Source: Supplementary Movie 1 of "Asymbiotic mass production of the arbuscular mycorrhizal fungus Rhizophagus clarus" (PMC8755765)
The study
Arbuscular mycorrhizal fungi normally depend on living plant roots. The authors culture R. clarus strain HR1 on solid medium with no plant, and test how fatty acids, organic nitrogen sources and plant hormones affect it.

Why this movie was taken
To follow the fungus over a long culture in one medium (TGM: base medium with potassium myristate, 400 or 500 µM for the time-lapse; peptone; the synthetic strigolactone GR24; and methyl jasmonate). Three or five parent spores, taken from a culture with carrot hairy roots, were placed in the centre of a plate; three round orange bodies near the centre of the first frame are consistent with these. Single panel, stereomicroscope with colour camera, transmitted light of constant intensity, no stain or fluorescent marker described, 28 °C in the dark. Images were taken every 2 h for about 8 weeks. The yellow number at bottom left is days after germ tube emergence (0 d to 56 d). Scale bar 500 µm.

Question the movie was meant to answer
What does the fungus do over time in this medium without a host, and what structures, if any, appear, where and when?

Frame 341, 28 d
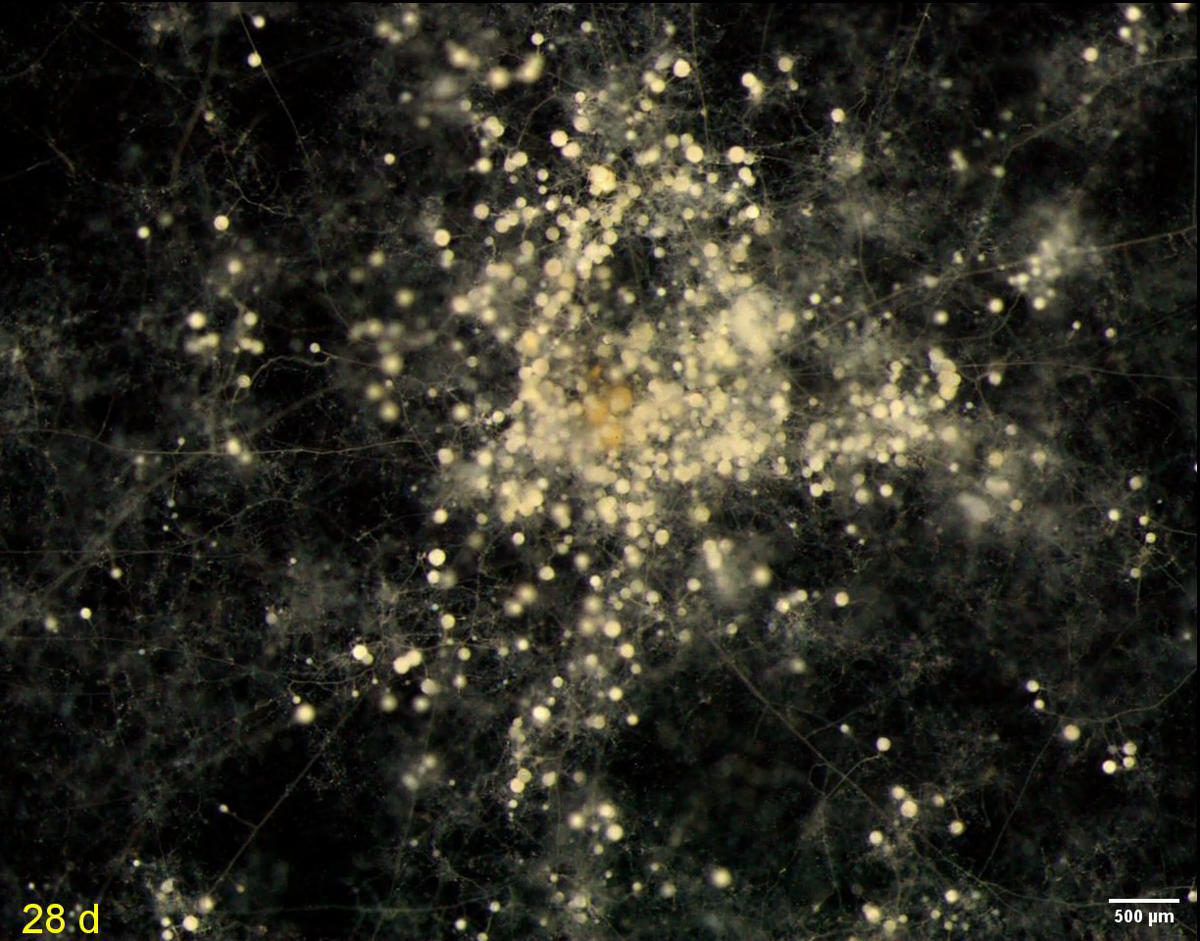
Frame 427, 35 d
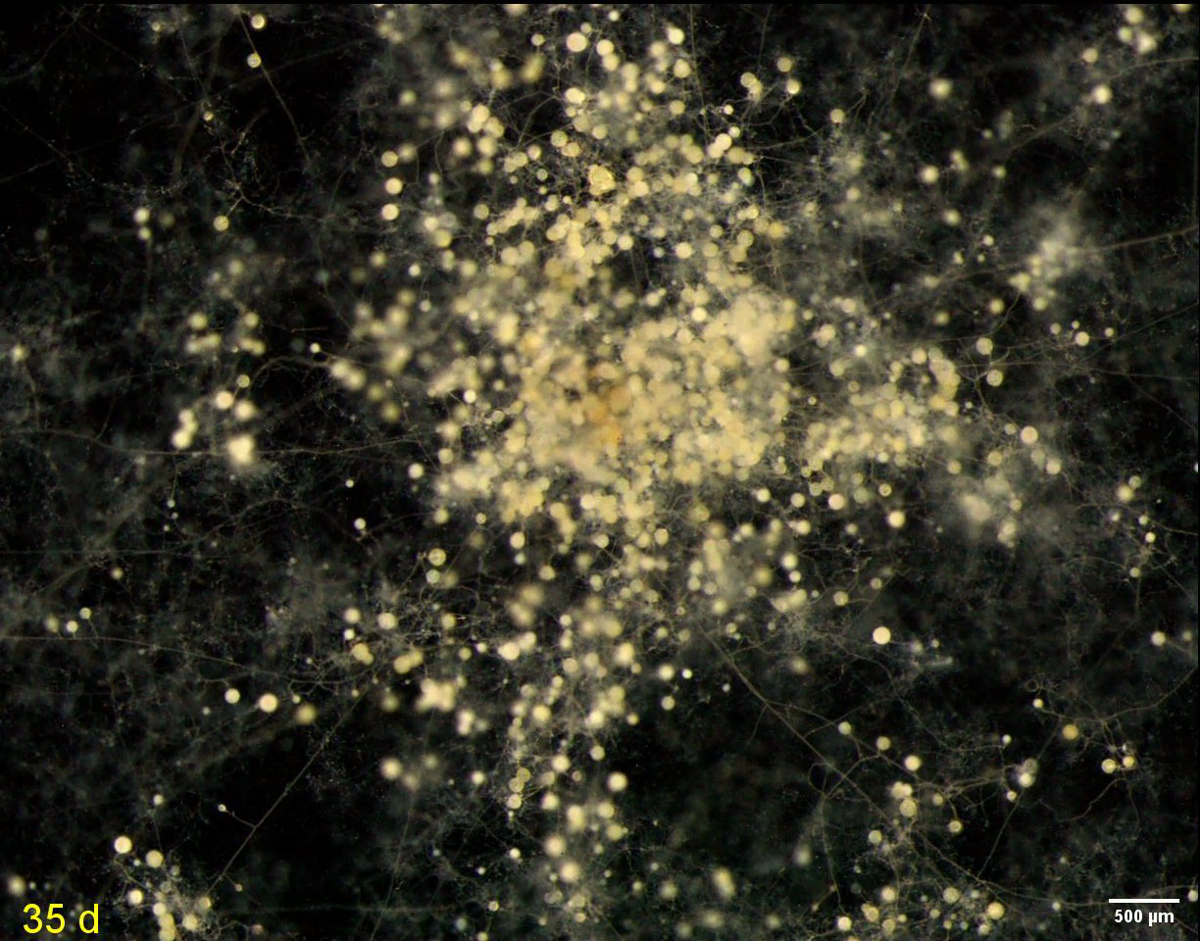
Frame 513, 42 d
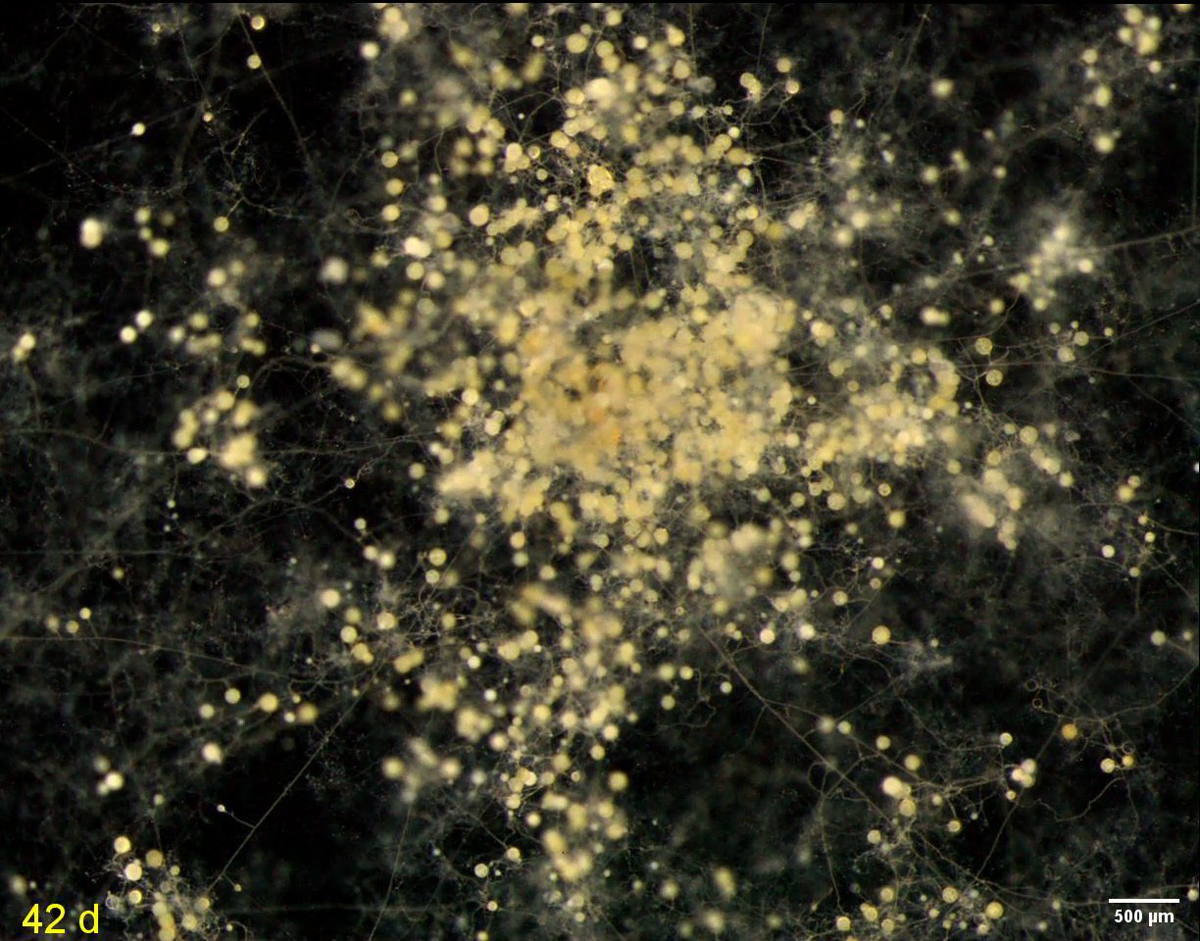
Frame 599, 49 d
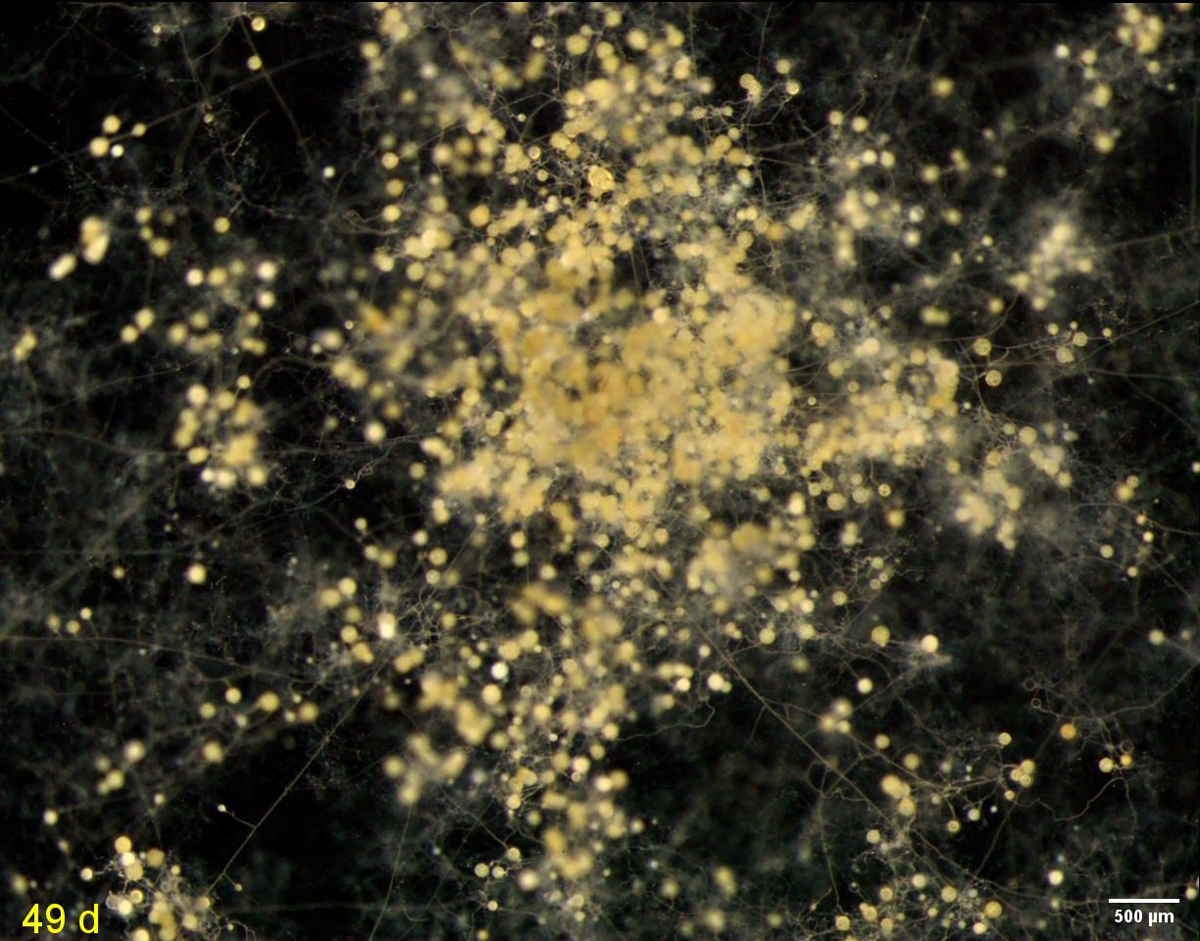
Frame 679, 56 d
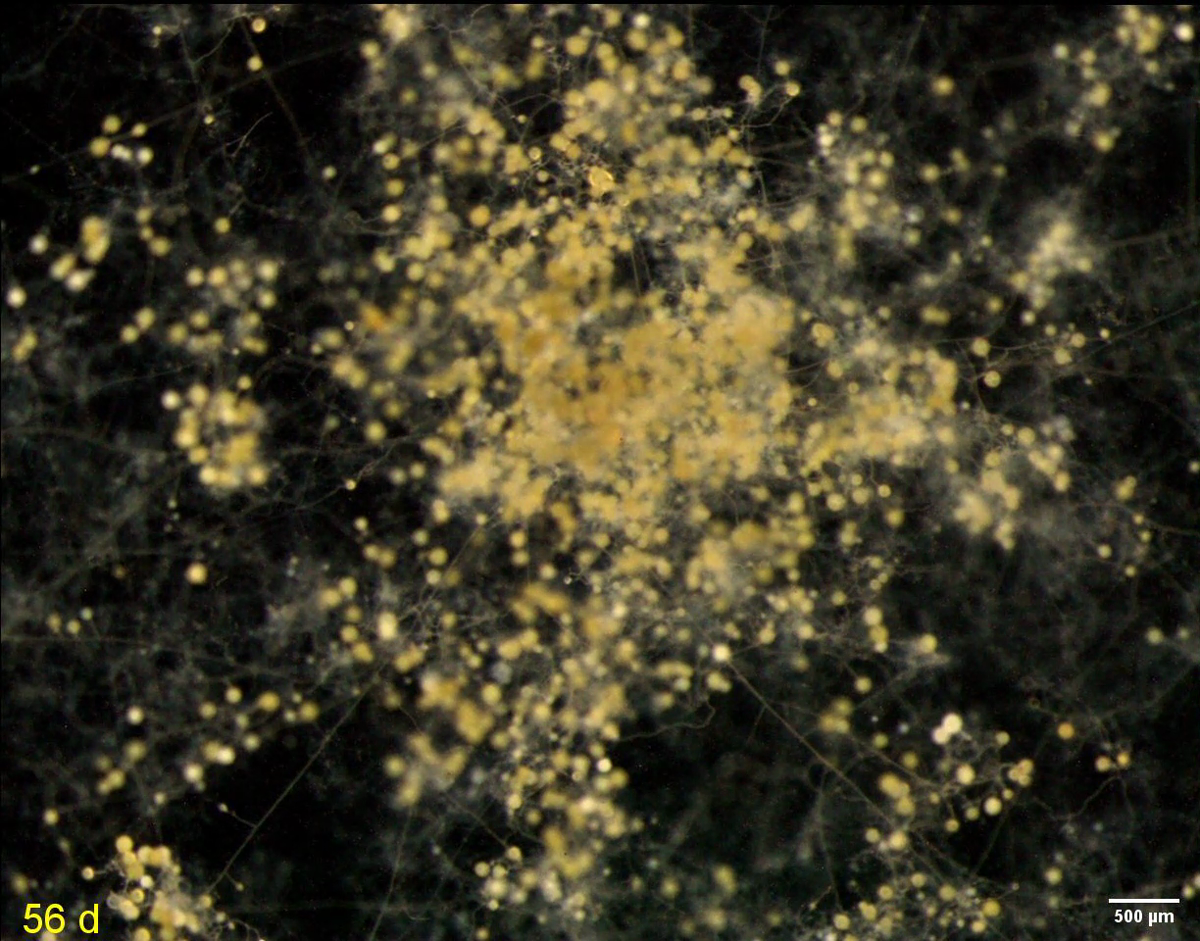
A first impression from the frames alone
Bodies burst abruptly during rapid swelling, never visibly after yellowing. Seen in the 2 h frames described in the notes: three or four pale, still swelling or freshly filled bodies rupture within about 4 h near days 31, 39, 42 and 50, leaving a spreading mass that greys, while adjacent bodies stay intact. None of the recorded cases was already yellow. Inference: a short vulnerable window may exist in which inflow outruns wall building. The sharing of cytoplasm makes it notable that no visible damage spreads to the supplying mycelium, which suggests rapid sealing, though septa are not resolved.

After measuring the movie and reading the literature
Growing fungal spores burst, and some shells refill
In one plant-free culture about 30 new fungal spores burst and spilled their contents, 27 of them within 48 hours of appearing, and in 5 of the 19 clearest cases the old shell later seemed to fill again.

What cannot be said comes first. There is one movie, one medium, no stain and no depth; the cause of bursting is untested, and refilling was not compared with matched control spots.

Arbuscular mycorrhizal fungi make a spore by moving cytoplasm from a shared mycelium into a swelling on a hypha. The first reader saw three or four swellings burst. The pixels confirm it. At the clearest site a white body on a visible stalk enlarges for about 32 h and, between two decoded frames 4 h apart, becomes a two-lobed mass that fades over days beside untouched neighbours. It is not a focus or splice fault.

It is commoner than reported: 30 sites, 19 of them clear, roughly 2% of spores detected. Of the 30, 27 burst within 48 h of becoming visible and 28 were still enlarging, the age at which intact spores finish growing. About 90% of bodies in view were over 100 h old, and bursts pasted onto such bodies were recovered about 90% of the time, yet no clear old-body burst was found. Against this, one crowded site measures 192 h and is unresolved, another measures 72 h beside the clock text, and a third, at 212 h, is a shell that had refilled. Colour is a weaker guide than age. An older, yellowish body did lose its contents, slowly and without a spill.

A thin wall failing under filling pressure fits, but it is inference. Bursting bodies are no larger than their contemporaries, so outrunning inflow is not shown. Bursts per spore rise late, so an ageing medium may contribute, as may easier detection.

The lack of spreading damage is supported; sealing is not resolved. In 5 of 19 clear sites the old shell outline appears to fill again 7-12 days later: lastingly in two, with a second rupture in one and renewed emptying in two. At the first site a body had already formed in the debris after about three days. Thirteen sites show no clear refill, and one more is uncertain. A new spore lying over the shell remains possible at any single site.

The paper's text, its time-lapse figure and the supplements searched do not mention bursting. The nearest opened work shows germinating spores emptying into hyphae, and hyphae that empty and refill; spores inside dead spores are also known. What is left as new is the timed bursting of growing spores and the apparent refilling of their shells. Only open papers were searched.

Decisive test: image stalk, wall and membrane in depth through a burst and refill.

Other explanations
1. Focus, splice or lighting artefact: <2%. Single bodies change, debris lasts, neighbours do not move.
2. Bubbles or crystals instead of spores: <5%. Stalk, spore-like swelling and a hollow wall left behind at the clearest sites; attachment is not visible at most of the 30.
3. Grazer or contaminant: about 5-8%. A thin moving or coiling object lies beside the frame-469 site, and small moving objects occur elsewhere, but none is seen at the frame-371 site.
4. Chemical stress or ageing medium weakens walls: about 30% as a contributor. Bursts per birth rise late; only one medium filmed.
5. A locally defective branch: weak. 7 pairs <35 px against 3.1 expected, p=0.056; 4 pairs <20 px against 1.5, p=0.067; median neighbour distance p=0.049. Repeats at the same shell contribute.
6. 'Refill' is a new spore above or below the old shell: about 30-40% for any one site. Crowding makes chance overlap likely and no matched control was run; outline coincidence at sites 371, 379 and 459 argues against it.

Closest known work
PMC10964749 (AMF-SporeChip, passages opened) is nearest: germinating Rhizophagus spores discharge contents, some collapse and eject contents into attached hyphae; hyphae retract cytoplasm behind septa and can refill. Same: loss and reversible refilling of compartments. New here: growing, not germinating, spores spill outside, and some shells refill.
PMC5352753 (passages opened): cites Koske 1984, spores inside dead spores, and sporulation in other cavities. Same: a spore in an old shell. New here: the shell is watched bursting and refilling. Koske 1984 not opened.
PMC3060866 (passages opened): spores start as hyphal swellings, with a septum in the mother hypha of a 15-day juvenile spore; no bursting in the passages returned.
PMC7989550 (abstract opening only): healing of damaged hyphae.
PMC8876493 (opened): no matching passage.

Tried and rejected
First age estimate chose the body by recent rise, which favours young bodies; replaced by dimming-based location. Looser detector (726 hits) mostly caught normal growth. Oversize as cause: not supported (percentile 0.43). Spatial clustering: borderline. A first control script returned nothing and was rewritten. Moving objects at frames 225-231, 263-265 and 467-475 were not counted. Missing: refilling rate against matched control spots; the call budget ran out.

